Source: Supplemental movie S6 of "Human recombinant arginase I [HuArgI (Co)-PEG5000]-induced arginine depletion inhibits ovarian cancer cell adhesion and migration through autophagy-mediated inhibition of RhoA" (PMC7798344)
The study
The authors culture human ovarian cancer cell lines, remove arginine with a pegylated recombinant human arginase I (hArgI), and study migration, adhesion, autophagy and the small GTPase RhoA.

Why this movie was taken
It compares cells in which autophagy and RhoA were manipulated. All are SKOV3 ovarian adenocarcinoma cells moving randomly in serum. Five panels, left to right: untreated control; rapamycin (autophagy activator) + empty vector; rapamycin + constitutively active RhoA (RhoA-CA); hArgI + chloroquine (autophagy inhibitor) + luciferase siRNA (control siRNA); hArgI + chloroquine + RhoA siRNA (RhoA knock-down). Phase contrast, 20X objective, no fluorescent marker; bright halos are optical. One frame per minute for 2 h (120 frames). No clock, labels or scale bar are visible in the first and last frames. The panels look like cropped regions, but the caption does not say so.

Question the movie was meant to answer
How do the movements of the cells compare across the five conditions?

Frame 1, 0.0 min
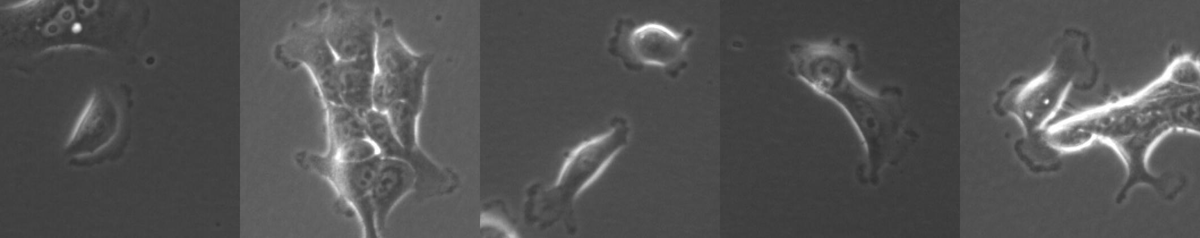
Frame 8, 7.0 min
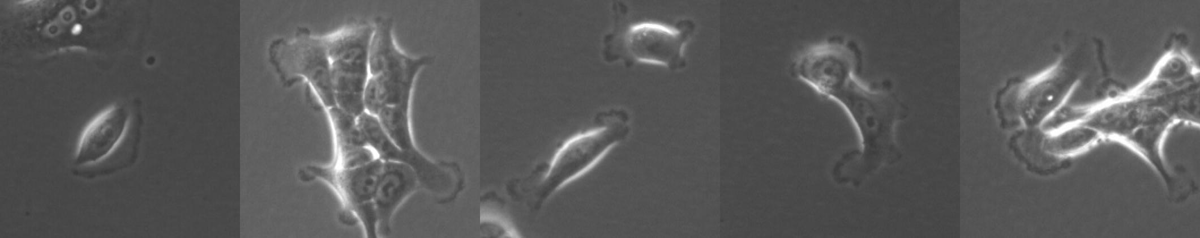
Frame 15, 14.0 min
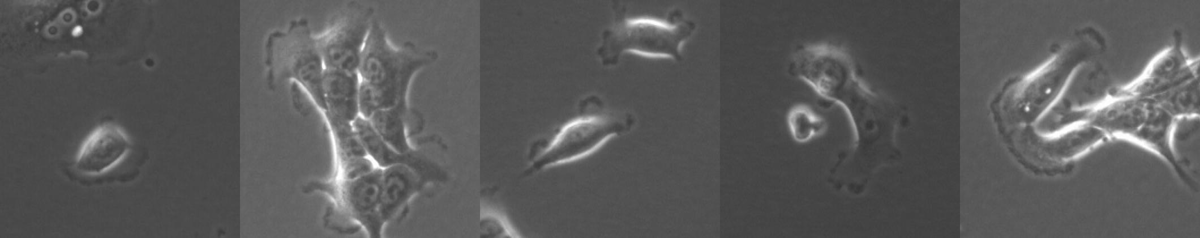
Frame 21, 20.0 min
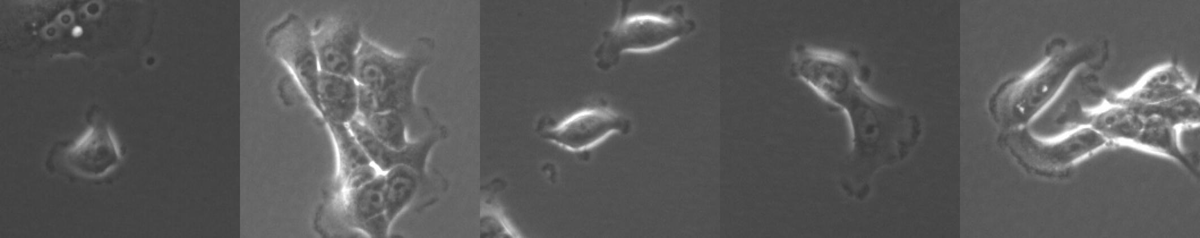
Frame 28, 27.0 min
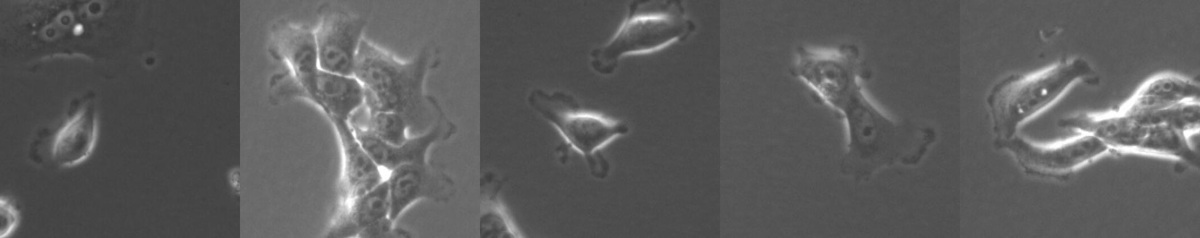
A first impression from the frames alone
The siRNA pair diverges in the unexpected direction: the control-siRNA cell flattens while RhoA-depleted cells round into domes. Seen: the hArgI/chloroquine control starts with a clear phase halo and ends as a thin, low-contrast sheet with broad, faint lamellae. The RhoA-depleted cells change one after another from spread or angular to bright domes or ovals (first cell about 34-46 min, cluster tip about 53-57 min, lower cell partly after 76 min, upper cluster cell at 108-110 min and round by 119). Known: losing RhoA/ROCK contractility usually spreads cells or leaves long unretracted tails. Inference: other Rho family members may take over contraction, adhesion may fail when RhoA-dependent adhesion maturation is lost, or the cells may be stressed. Focus, crowding and the single control object are alternatives.

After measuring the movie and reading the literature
Cells lose tails, round up and stay still
In one small field of ovarian cancer cells given arginase, chloroquine and RhoA siRNA, three cells came loose, drew in and almost stopped moving while the matched control pair flattened, but cells in other conditions, including over-active RhoA and arginase alone, also drew in and rounded.

No available movie can test why these cells round: there is no second siRNA field, adhesion marker, death dye or per-cell RhoA measure. What follows is a description of a few cells.

The observed divergence is real. The control-siRNA object spreads (area +27%, halo per area -64%). It contains two nuclei in two lobes, and the lower was thin from the start. Nucleolus contrast holds, arguing against gross defocus, although fine detail falls with the halo. In the RhoA-siRNA panel, 3 of 3 cells that come free compact, each as an attachment gives way: the first cell's rear tip at about frame 37, the lower cell's link at frames 74-76, the upper cell's contact between frames 109 and 110. One becomes nearly round, one a compact oval, one keeps a tail.

Specificity to RhoA loss is not supported. Two of two RhoA-CA cells round. Rapamycin + vector gains more halo, +130% against +24%. An hArgI+chloroquine cell without siRNA is a dome for most of S5, re-spreads and rounds again. With hArgI alone, at least four cells separate and compact, two staying oval and in place from frame 30 to the end. The last is the closest match, and the paper finds low active RhoA after hArgI, so it fits the paper's model but also makes the event ordinary here.

The freed RhoA-siRNA cells then move little: 0.03-0.07, 0.14 and 0.06-0.32 diameters per 8 min, against 0.36-0.53 for RhoA-CA and 0.24-0.88 for the S5 dome. The ranges overlap. Lamella also overlaps: present in 27%, 0% and 21% of frames against 76% and 31% for RhoA-CA; cell 1 kept a lamella for its first minutes. With three cells from one crop this is suggestive only.

The paper reports reduced adhesion after RhoA knock-down and no chloroquine rescue of migration without RhoA. Its adhesion images show sparse, often round cells, but it plots stain and migration, not shape. The nearest opened paper shows that partial de-adhesion makes HeLa cells round, with ROCK required. RhoA-depleted PC3 cells are described as elongated, and RhoB-depleted ones as rounding, so rounding here is a mild puzzle. Incomplete knock-down, other Rho proteins or elastic recoil could solve it; none was measured.

Verdict: the observation stands for these cells; weak adhesion is the likeliest but inferred cause; crop choice and cell variation are a serious rival. A small new case of known behaviour.

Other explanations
1. Ordinary variation and choice of crop (sparse pair versus crowded cluster). For: rounding in all movies opened; rapamycin + vector compacts more; one crop per condition; movement and lamella ranges overlap. Against: all 3 freed cells end lamella-poor and nearly still. About 25%.
2. RhoA-specific rounding through RhoB/RhoC contraction. For: RhoA is depleted in the population, and ROCK is needed for de-adhesion rounding. Against: 2 of 2 RhoA-CA cells and non-siRNA cells also round. Test not run. About 5%.
3. Stress or early death. For: hArgI, chloroquine and transfection together; floating debris; no re-spreading for 10-75 min. Against: no blebbing or break-up of the domes seen. Death dye absent. About 7%.
4. Mitotic rounding. Against: starts with tail release and cell 1 does not divide in about 75 min; arrest not excluded. About 2%.
5. Focus or brightness artefact. Background steps occur and fine detail in panel 4 falls, but nucleolus contrast holds and outlines change. About 1%.

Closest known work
Nearest: PMC10165398 (opened): partial loss of adhesion makes interphase HeLa cells round over about 15 min, needing actin and ROCK but not Ect2. Same kind of event; differs in being enzyme-induced, without RhoA siRNA. PMC7798344 (source, opened): same cells, lower adhesion and motility, rounding not described. PMC3376739 (opened): RhoB-depleted PC3 cells often round up while migrating and then show little net movement; RhoA-depleted PC3 cells are described as elongated. PMC7487901 (opened): RhoA siRNA inhibits A549 migration; tail-release failure goes with persistent RhoA activity after StarD13 loss. PMC4282698 (opened): arginine-starved glioblastoma cells lose wide lamellipodia but elongate. PMC4848558 (abstract only): single RhoA or RhoB loss is mild in macrophages, double loss impairs tail retraction. PMC3166870 could not be opened. Left as new: only the sequence release, compaction, poor re-spreading in three RhoA-siRNA SKOV3 cells under hArgI+chloroquine.

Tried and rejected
RhoA-specific rounding: rejected as shown, since RhoA-CA, hArgI+chloroquine and hArgI-alone cells compact too. A clean stationary/motile split: softened after equal-window measurement showed overlap. Gross defocus in panel 4: nucleolus contrast held, although fine detail fell. Whole-panel area in panel 5: unreliable mask. An automatic tail-tip trace failed by catching the cluster, so release times are by eye. A panel-1 shift at the last frame is probably the migrating cell entering the measured box, not stage drift.

